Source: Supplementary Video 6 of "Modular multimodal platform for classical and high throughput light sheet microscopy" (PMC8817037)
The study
The authors build a modular light-sheet microscope (Flexi-SPIM) with interchangeable illumination, detection and sample-mounting modules, and test it on live and fixed samples, including zebrafish embryos and larvae and 3D cell cultures.

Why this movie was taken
It is a live-imaging example for the Hybrid mode, in which the fish is drawn into a FEP tube, stopped under the objective, and scanned by moving the light sheet and the objective together, with illumination from both sides in turn. The zebrafish carries arg2:mCherry, used to mark macrophages, and was wounded at the tail before filming; the caudal fin is in view. Two channels were acquired, but only the red one is shown, in grey, in a single panel. Each frame is a maximum intensity projection of 100 planes over 200 µm. There are 134 time points, 2 min apart; the printed clock (hours:minutes) runs from 00:00 to 04:26. Scale bar 100 µm. The wound is not marked in the frames, and the fish's age and the delay after wounding are not given.

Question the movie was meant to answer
What do the labelled cells in the caudal fin do, in position and shape, during the hours filmed after a tail wound?

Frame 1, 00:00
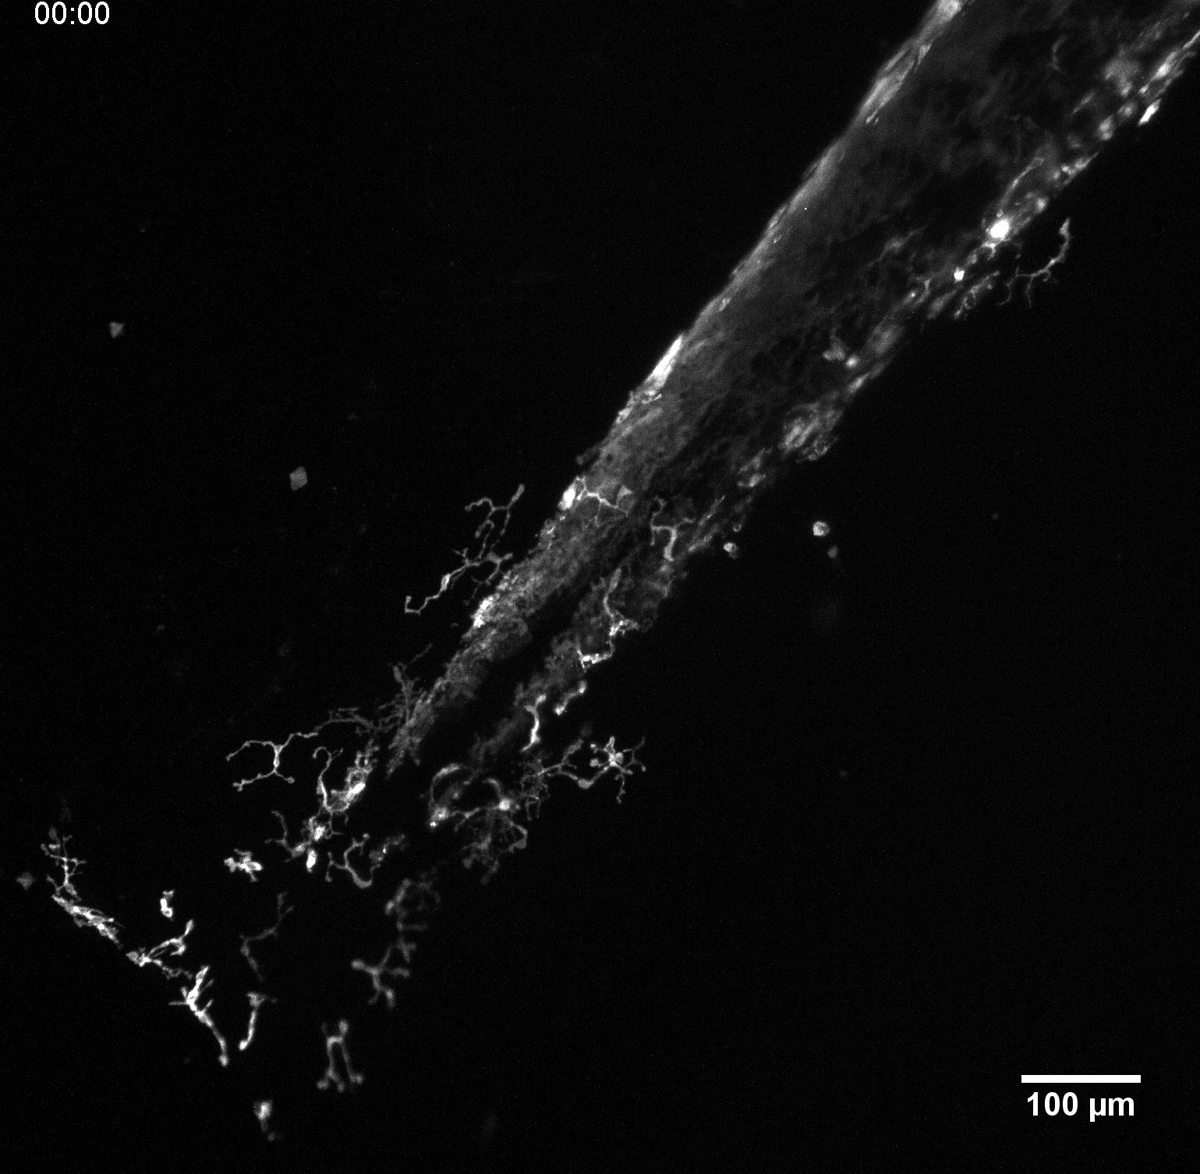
The system is the caudal fin of a zebrafish after tail wounding, a thin double sheet of epidermis around sparse mesenchyme at the end of the trunk. Macrophages crawl through such tissue, clearing debris and sensing damage; in other zebrafish fin wounds, hydrogen peroxide, chemokines and products of dying cells draw leukocytes toward the cut. The arg2:mCherry reporter is used here to mark macrophages. Arginase 2 competes with nitric oxide synthase for arginine and is often linked to a repair-type state, but label alone establishes neither state nor identity: in an independent arg2:GFP line, skin ionocytes are labelled without injury, tail wounding switches the reporter on mainly in neutrophils within 3 hours, and only some macrophages show it 2–3 days later (PMC10163355). Long, branched cells are most probably macrophages; small compact ones are less certain. The movie will test whether these cells migrate, stay put or change shape.

Labelled cells already occupy the fin. Distal to the trunk, bright cells line up over roughly 240 µm, transverse to the body axis and stretched along that line. This is probably the wound margin, so recruitment may have begun before filming, though one frame cannot show arrival. Nearer the trunk tip, many cells extend long, branched processes, as tissue-surveying macrophages do, while a few between them and the margin are compact, a shape compatible with migration or phagocytosis. The diffuse trunk signal probably includes autofluorescence and unresolved labelled cells.

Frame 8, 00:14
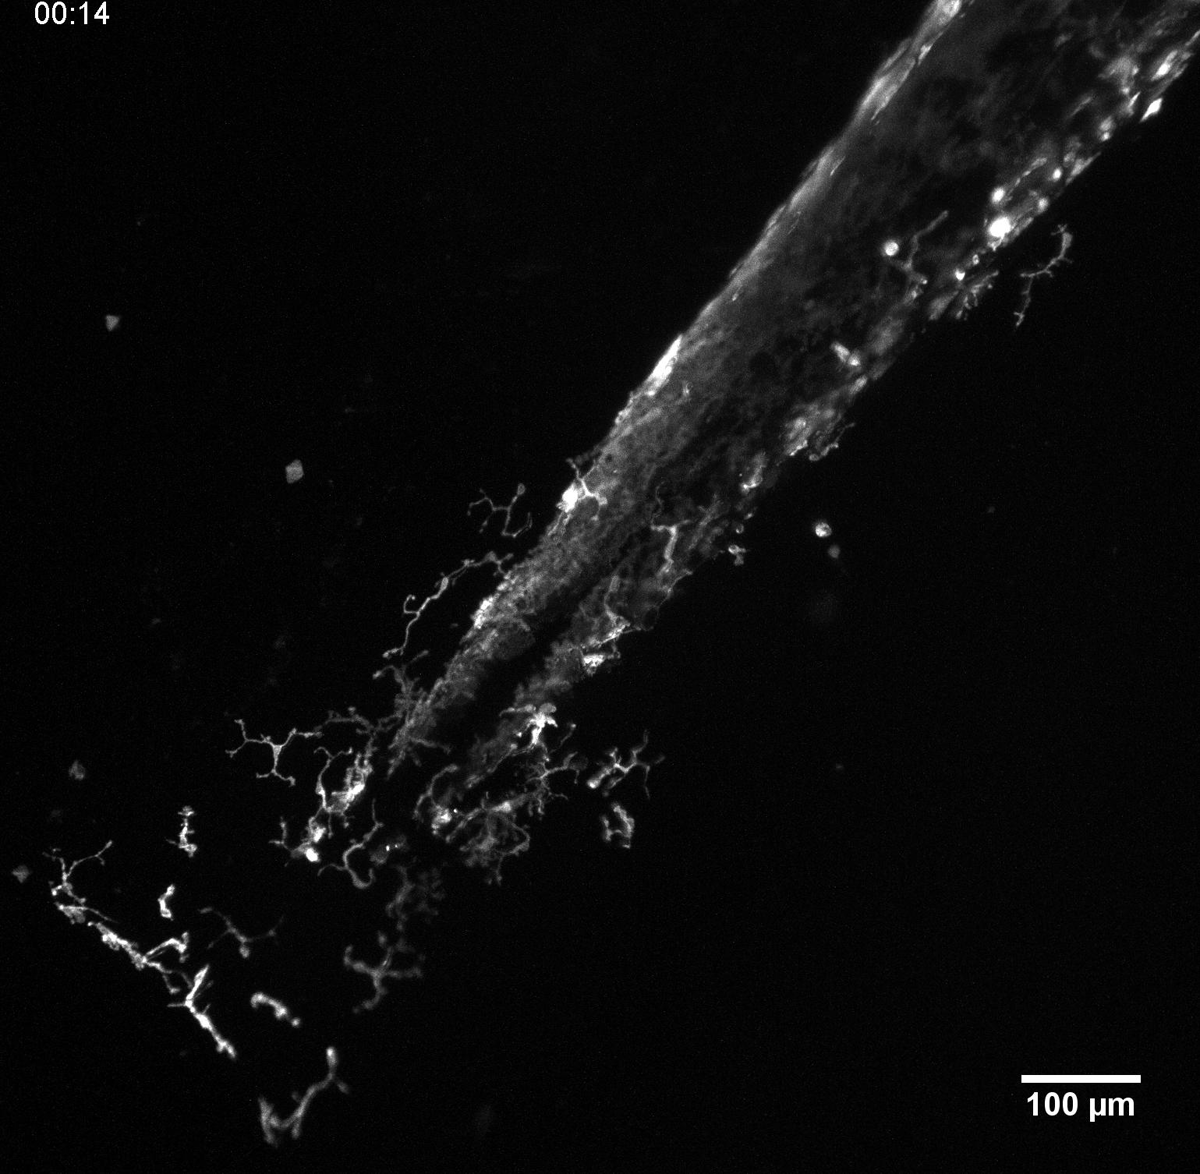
Two behaviours now separate among the fin macrophages: a few crawl, while most hold position and probe with their processes. A compact cell between trunk tip and presumed margin elongates, then shifts about 55 µm, or 4 µm/min, mainly parallel to the margin and only slightly closer to it; most of that travel falls in the first 8 minutes. A neighbour nearer the margin retracts its long body, becomes compact, then re-extends about 20 µm farther from it. These paths suggest local patrol rather than a uniform pull toward the wound, probably by actin-driven protrusion and rear retraction.

Macrophages along the margin remain lined up and only reshape locally, consistent with retention there. Branched cells beside the trunk keep their bodies in place while extending and withdrawing arms. Beyond the margin row's ventral end, a two-pronged cell reaches a compact one and their signals join, which could be contact or overlap in projection. Beside the trunk tip, a compact cell separates from a branched cluster; overlapping cells parting is likelier than division.

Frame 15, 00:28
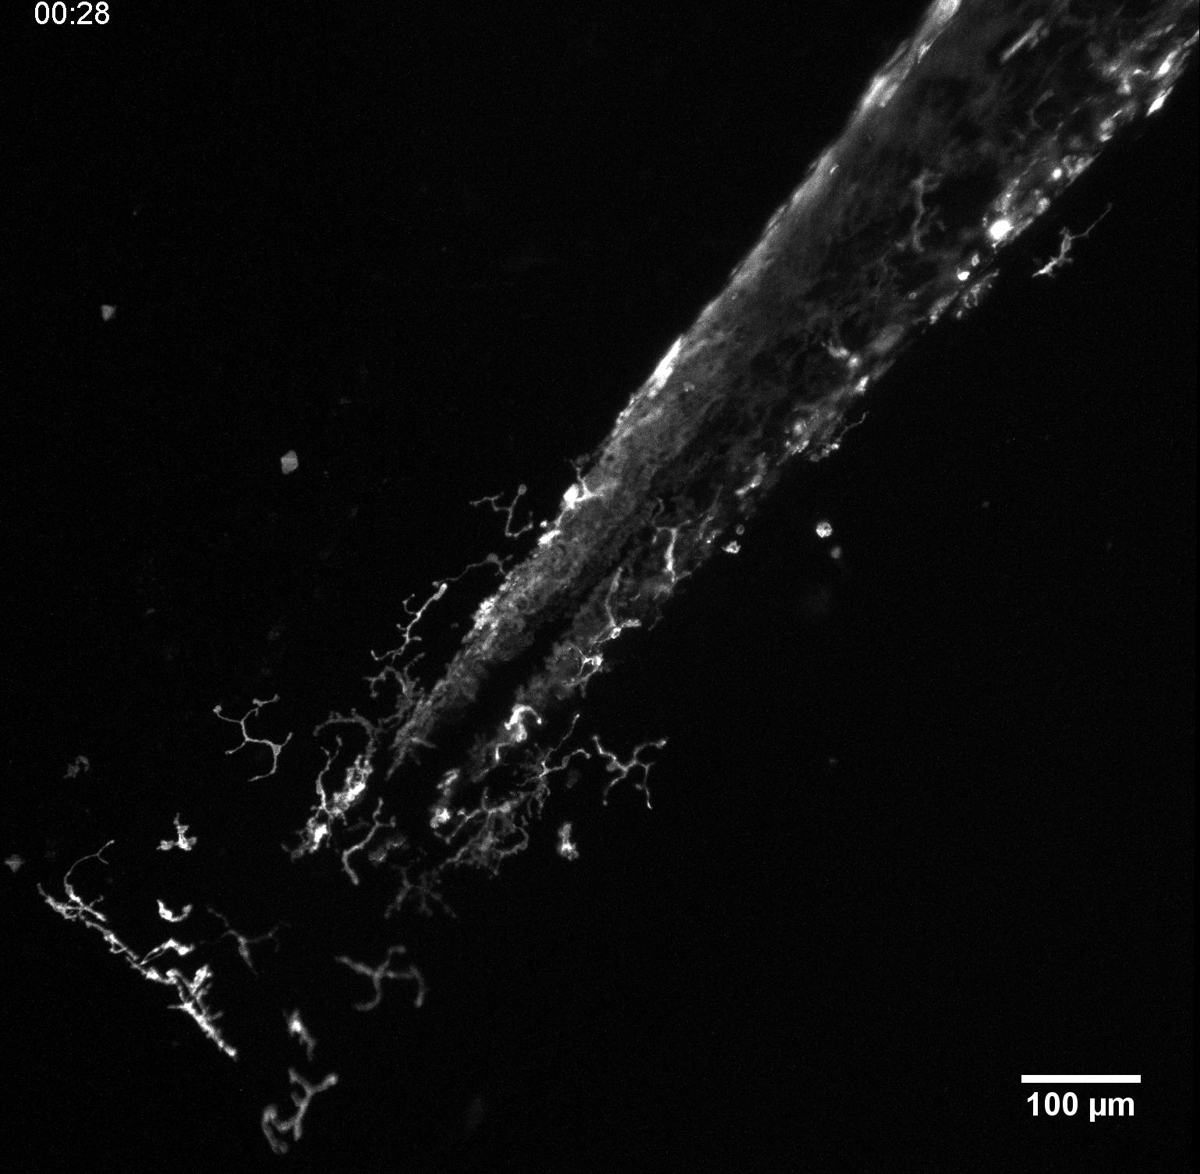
Several macrophages crawl, but they share no heading, which weakens the idea of one dominant pull toward the presumed wound at this stage. Ventral to the trunk tip, a compact cell pushes out a front by 00:24 and pulls in its rear by 00:26, ending about 45 µm away, distally and toward the fin's midline. This stepwise travel probably reflects actin-driven protrusion followed by myosin contraction. The compact cell just inside the margin pivots, then shortens, moving about 30 µm roughly parallel to the margin. Farther up the ventral trunk edge, a branched cell withdraws its distal arm, extends one toward the head and shifts about 25 µm that way.

Macrophages in the margin row stay put, remodelling only fine protrusions, which further supports retention. Dorsal to the trunk tip, a branched cell withdraws its arm from the trunk-side cells and extends others into the fin, as surveillance would require. A rounded signal in the trunk fades; spreading or leaving the imaged volume could explain this as readily as death.

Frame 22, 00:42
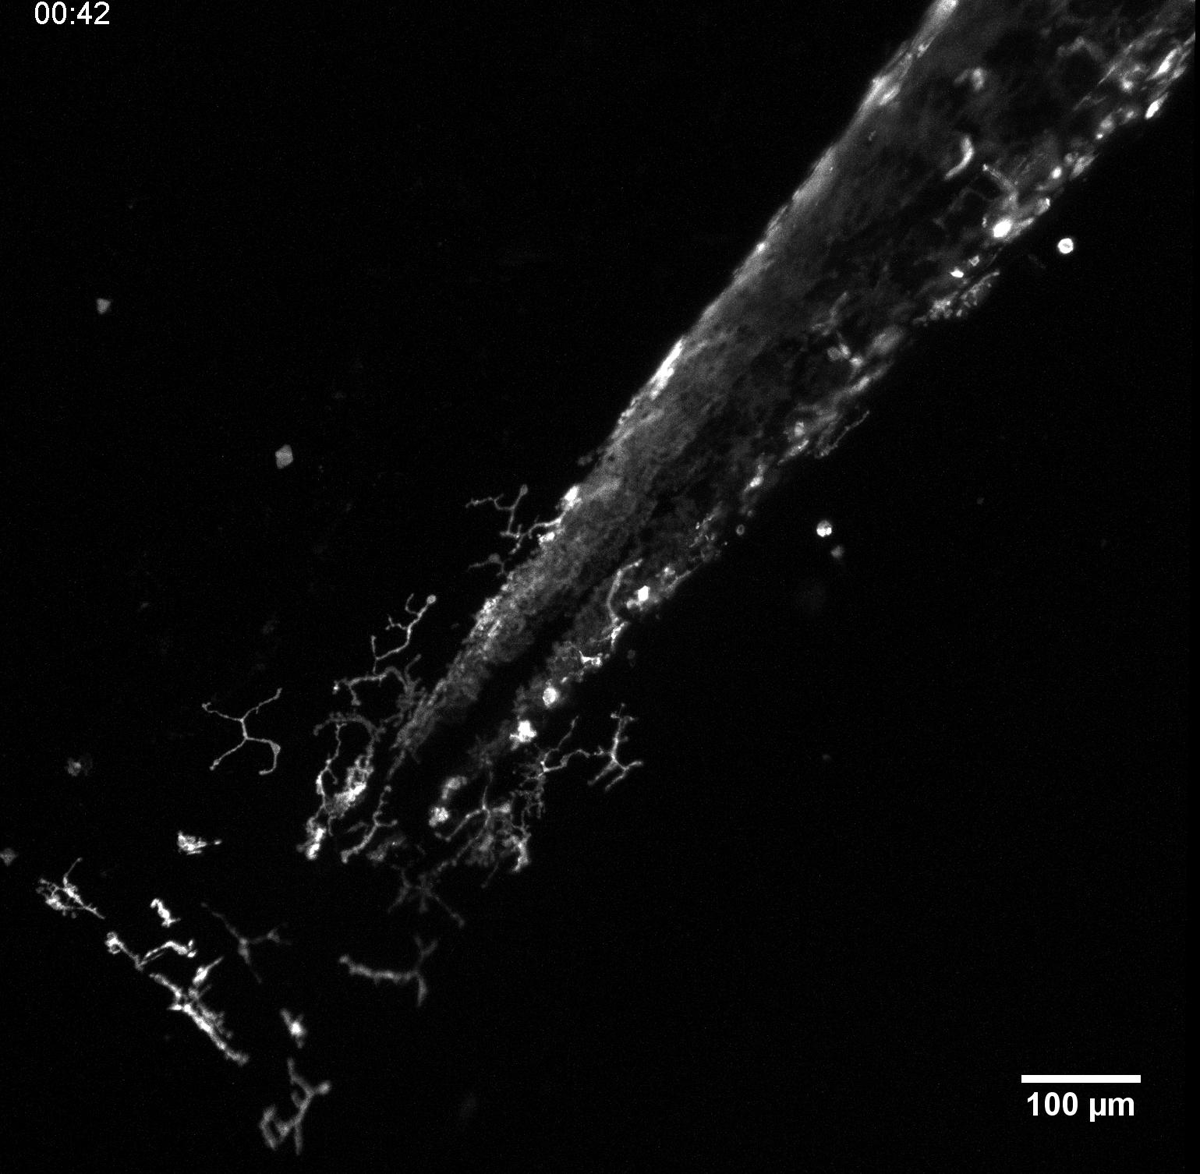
One labelled cell appears to enter mitosis while several others switch from branched surveying to compact shapes. It lies alone in the ventral fin beside the proximal trunk. At 00:32–00:34 its unlabelled nucleus shows as a dark centre; it pulls in its arms between 00:32 and 00:36, and by 00:38 is a bright sphere about 17 µm wide. At 00:40–00:42 a narrow dark bar crosses the sphere, as condensed chromosomes lined up on a metaphase plate would if they exclude mCherry. Its total signal stays nearly constant while it rounds, so it brightens by compaction. Dying or a pause before migrating would also round a cell, but neither predicts the bar; two halves separating would decide.

Along the ventral trunk, a curved cell compacts by 00:36 and a second rounded body appears just headward by 00:40. One cell dividing is possible, but a neighbour pulling in an arm is as likely. Farther up, a long cell shifts about 40 µm distally and shortens. The ventral crawler travels about 40 µm more and merges with the branched cluster by 00:36, perhaps touching it.

The margin row holds its position, but gaps open as its dorsal macrophages retract processes, so retention there does not require a continuous chain. There is still no general movement toward the margin.

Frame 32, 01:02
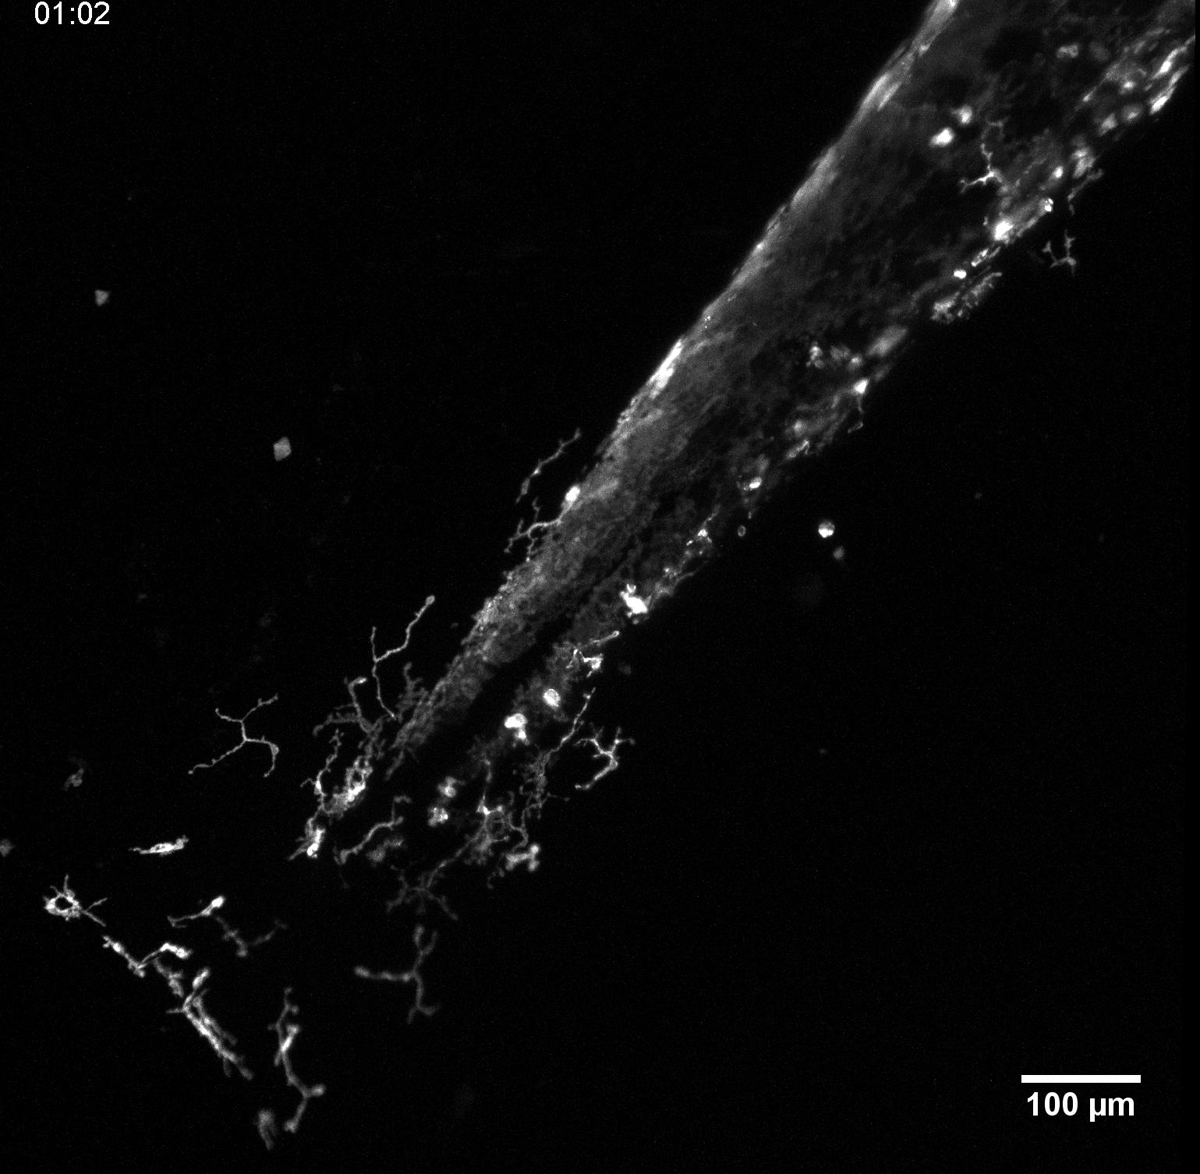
The rounded cell in the ventral fin beside the proximal trunk divides. By 00:44 the sphere lengthens and a dark patch sits near each pole, as separating chromosome masses would; by 00:48 both ends push out arms. The halves pull apart until a thin strand joins them at 00:58–01:00, and by 01:02 they are two branched cells about 55 µm apart, one near the trunk edge. At 00:54 they share the signal roughly 40:60, which favours division over a passing neighbour. So a labelled cell, probably a macrophage, can multiply in the wounded fish; one event cannot show that the wound prompted it.

Near the presumed wound, movement remains mixed. One compact macrophage elongates and crawls about 20 µm, slightly closer to the margin, while another moves its body about 20 µm away from it and stretches farther toward a branched cell. At the ventral end, a compact cell re-extends and its signal joins the two-pronged cell's. The rest of the margin row largely holds its place, but its dorsal-most cell now encloses a dark centre, perhaps an engulfed body or just curled arms.

Along the ventral trunk, arms curve into a ring by 00:52, then collapse into a compact body by 01:02. This could be wrapping of a target or two cells meeting; no cargo is labelled to tell.

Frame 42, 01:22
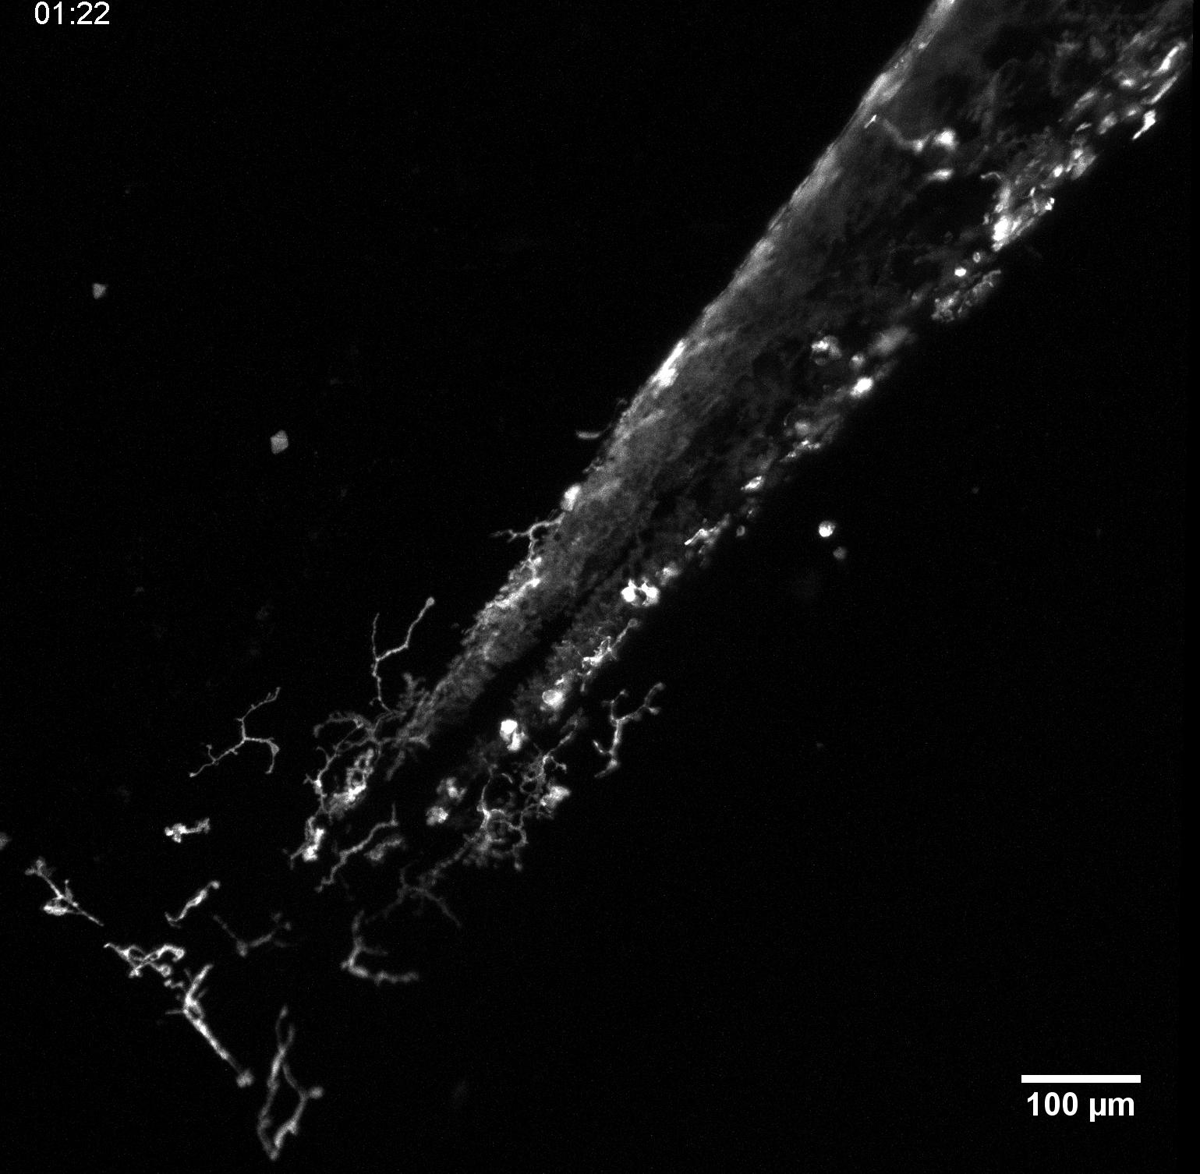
Macrophages still patrol locally, with no gathering at the presumed wound; several moves lead headward, away from it. Ventral to the trunk tip, a compact cell leaves the branched cluster around 01:12, extends into the fin, rounds up and returns beside the cluster about 55 µm farther headward. A branched neighbour elongates and shifts about 30 µm headward, probably by extending new arms and withdrawing old ones. Of the two daughters beside the proximal trunk, the one left in the ventral fin crawls to the trunk edge and merges with signal there by 01:10, so it is motile within about 25 minutes of division.

Just inside the margin, a macrophage reaches a branched neighbour at 01:06, then retracts by 01:12, fitting a brief contact or overlap in projection. The margin row remains in place. Its dorsal-most cell's ring opens into an elongated shape, favouring curled arms over a large engulfed body.

Along the ventral trunk, the recently compacted signal resolves into two adjacent rounded bodies from 01:08 onward. Unlike the cell that divided, it shows no lengthening sphere with dark poles, and two bodies already lay close together here, so overlapping cells are likelier than division, though no nuclear marker settles it.

